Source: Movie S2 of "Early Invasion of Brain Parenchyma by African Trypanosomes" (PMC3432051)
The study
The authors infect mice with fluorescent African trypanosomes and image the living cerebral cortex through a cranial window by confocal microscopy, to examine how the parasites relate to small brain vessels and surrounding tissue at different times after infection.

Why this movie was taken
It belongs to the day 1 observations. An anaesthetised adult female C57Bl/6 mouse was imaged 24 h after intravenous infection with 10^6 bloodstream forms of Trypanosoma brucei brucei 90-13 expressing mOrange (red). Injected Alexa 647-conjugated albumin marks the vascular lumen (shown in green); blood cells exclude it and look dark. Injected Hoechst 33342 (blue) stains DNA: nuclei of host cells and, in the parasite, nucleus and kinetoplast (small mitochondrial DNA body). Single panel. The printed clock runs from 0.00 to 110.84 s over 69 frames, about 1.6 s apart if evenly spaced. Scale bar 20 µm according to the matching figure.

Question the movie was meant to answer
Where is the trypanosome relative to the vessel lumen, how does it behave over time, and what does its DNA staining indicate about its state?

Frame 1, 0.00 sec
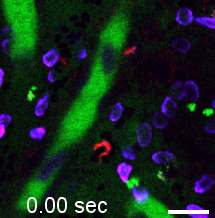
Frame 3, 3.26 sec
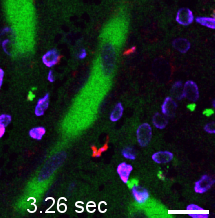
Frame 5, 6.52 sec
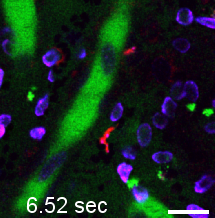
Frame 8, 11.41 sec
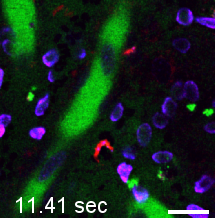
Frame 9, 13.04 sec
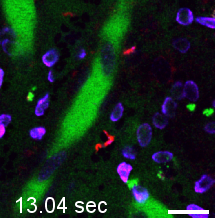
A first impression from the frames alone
Free body sweeps and movable neighbours suggest an open fluid space, not packed neuropil. Frames: the main parasite swings its ends 10-12 µm between frames, dark pockets shift and refill around it, and the second parasite probably jumps 8-16 µm per 1.63 s. Nearby host nuclei do not visibly move. Established: extracellular gaps in neuropil are tens of nanometres wide, far narrower than a trypanosome. Inference: both parasites probably occupy a pre-existing or injury-made fluid compartment such as subarachnoid, pial or perivascular space, or a small bleed. 'Extravascular' therefore need not mean parenchymal.

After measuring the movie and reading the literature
Brain trypanosomes swim in leaked, cell-strewn fluid
In this one movie, two parasites outside the vessel move as if in a fluid pool containing leaked blood protein rather than pushing through solid brain tissue, and one of them stirs dark bodies that look like escaped red blood cells.

Untested first: nothing in this file labels red cells, the brain's glial boundary or depth, so neither the identity of the dark bodies nor the name of the space can be proved. The claim covers one movie and two motile parasites.

The paper uses the movie to show a trypanosome dividing in brain parenchyma one day after infection. Neuropil gaps are tens of nanometres wide (established), so a parasite there should deform what it crosses.

The main parasite lies in weak green haze among dark rounded bodies that shift every frame. These are not empty pockets: their area stays at 72.7 ± 3.8 µm² while they wander over a 191 µm² footprint. Discrete matter is being pushed. Isolated bodies elsewhere are about 4.8 x 2.9 µm, exclude albumin and lack DNA signal; one appears as a ring. Extravasated red cells fit best (inference). Trypanosomes displace red cells without deforming them in vitro, and cortical bleeds show dark red cells in leaked dye.

A dimmer second parasite ranges over 16 x 43 µm, median step 3.7 and maximum 15.4 µm per frame. Green falls to 0.63 of normal where it lies and returns to 0.96 one frame later; shuffled control 0.996. Six of six nuclei stay within 0.3 µm. Haze is 19-32 units around the parasites but 2.7 in upper-right tissue. The quoted 10-12 µm sweep is a maximum; the median is 3.3 µm.

Several results pull the other way. Bodies the second parasite overlaps hardly move. Its green loss is partial, so it may be only partly in plane. The area predicts 6-7 bodies, while 4-5 are seen and a counter gives 3.6. Leaked plasma can also permeate true parenchyma. I therefore put a fluid or torn space at 82%, and cannot separate membrane space, perivascular space or small bleed.

It does not generalise: 0 of 5 other movies reproduce the whole finding. In S1 and S10 parasites stay within about 10 µm without haze. S4 and S5 show haze and dark bodies at day 2, when leakage is reported, but S5 also has parasites in dark tissue.

The paper mentions neither red cells nor leakage here, though dark bodies are visible in Fig. 2, and excluded animals with extensive bleeding. The general objection is in print: Coles et al. could not confirm early invasion except once when the skull was penetrated; others favour pial layers or note missing histology. New is only this movie's direct evidence. It weakens S2 as proof of parenchymal location; it does not question the division itself.

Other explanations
1. Parasite moves through soft neuropil containing leaked plasma, as the paper's wording implies (about 12%). For: the paper excluded surface vessels and reports z-stacks; leaked plasma can permeate parenchyma; dark bodies near the second parasite do not move. Against: refilling within one frame, moved discrete bodies, immobile nuclei, 43 µm excursions. Not tested: neuropil displacement itself, because neuropil is unlabelled.

2. Dark pockets are holes the parasite opens (about 5%). Against: dark area constant at 5% CV while positions change; rounded bodies.

3. Dark bodies are platelets, cell fragments or processes (about 20-25%). For: no label; smaller than the usual ~6 µm mouse red cell; body count mismatch. Against: 4.8 x 2.9 µm outlines and a ring with pale centre suit tilted or face-on red cells.

4. Second parasite is above or below the hazy plane (about 5%). For: it is dim, overlaps static dark bodies in 21% of its area and nuclei in 7%, near the 15% and 8% expected from the region. Against: green falls 37% exactly where it lies. Partial overlap of the optical section is likely.

5. Haze is out-of-focus light. Against: excluded by 3-5 µm bodies and by the parasite; 2.7 units in other tissue of the same field.

6. Drift, repeated frames, brightening. Against: drift ≤0.2 px; brightened frames removed or normalised.

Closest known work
Nearest: PMC4400075 (opened), Coles 2015, thinned-skull two-photon: extravascular trypanosomes essentially confined to dura up to 40 dpi; could not confirm this paper's early parenchymal invasion 'except in one case, when the skull was accidentally penetrated'. Same: doubt about compartment and craniotomy. Differs: does not analyse this movie, no displaced bodies or haze test; dura rather than pia or bleed.

PMC3950183 (opened): Mogk 2014, EM in rats; healthy trypanosomes between pia mater layers and in the Virchow-Robin space; those placed in parenchyma degrade in 2-3 days.

PMC5217973 (opened): says that here 'the occurrence of parasites in the neuropil was not verified histologically'; it does find trypanosomes in rat parenchyma later.

PMC3499580 (opened): trypanosomes displace but do not deform red cells in vitro.

PMC3197572 (opened): microhaemorrhage in mouse cortex, dark red cells in leaked dye; far larger, no parasites.

PMC3320268 (search abstract only): no trypanosomes in parenchyma outside vessels by EM.

Left as new: only the direct evidence in this movie (conserved, stirred bodies; haze displacement and refilling).

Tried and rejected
Fixed green threshold for pockets failed in brightened frames; replaced by a per-frame reference. Automatic body counting was unreliable because bodies touch, and gave fewer (3.6) than the area predicts (6-7). Row analysis of vessel lumen was inconclusive about flow. A search for moved bodies along the second parasite's path was essentially negative (ring body only, 16.3 versus 13.0). Red-cell-like bodies in S1 and S10 cannot be judged without haze. Second parasite wholly out of plane: rejected by local green loss. Generalising to all movies: rejected, since S1 and S10 parasites stay within about 10 µm and S5 has parasites in dark tissue. A stationary red object beside the central vessel in S2 (about x 130, y 48) was not identified and is not counted.

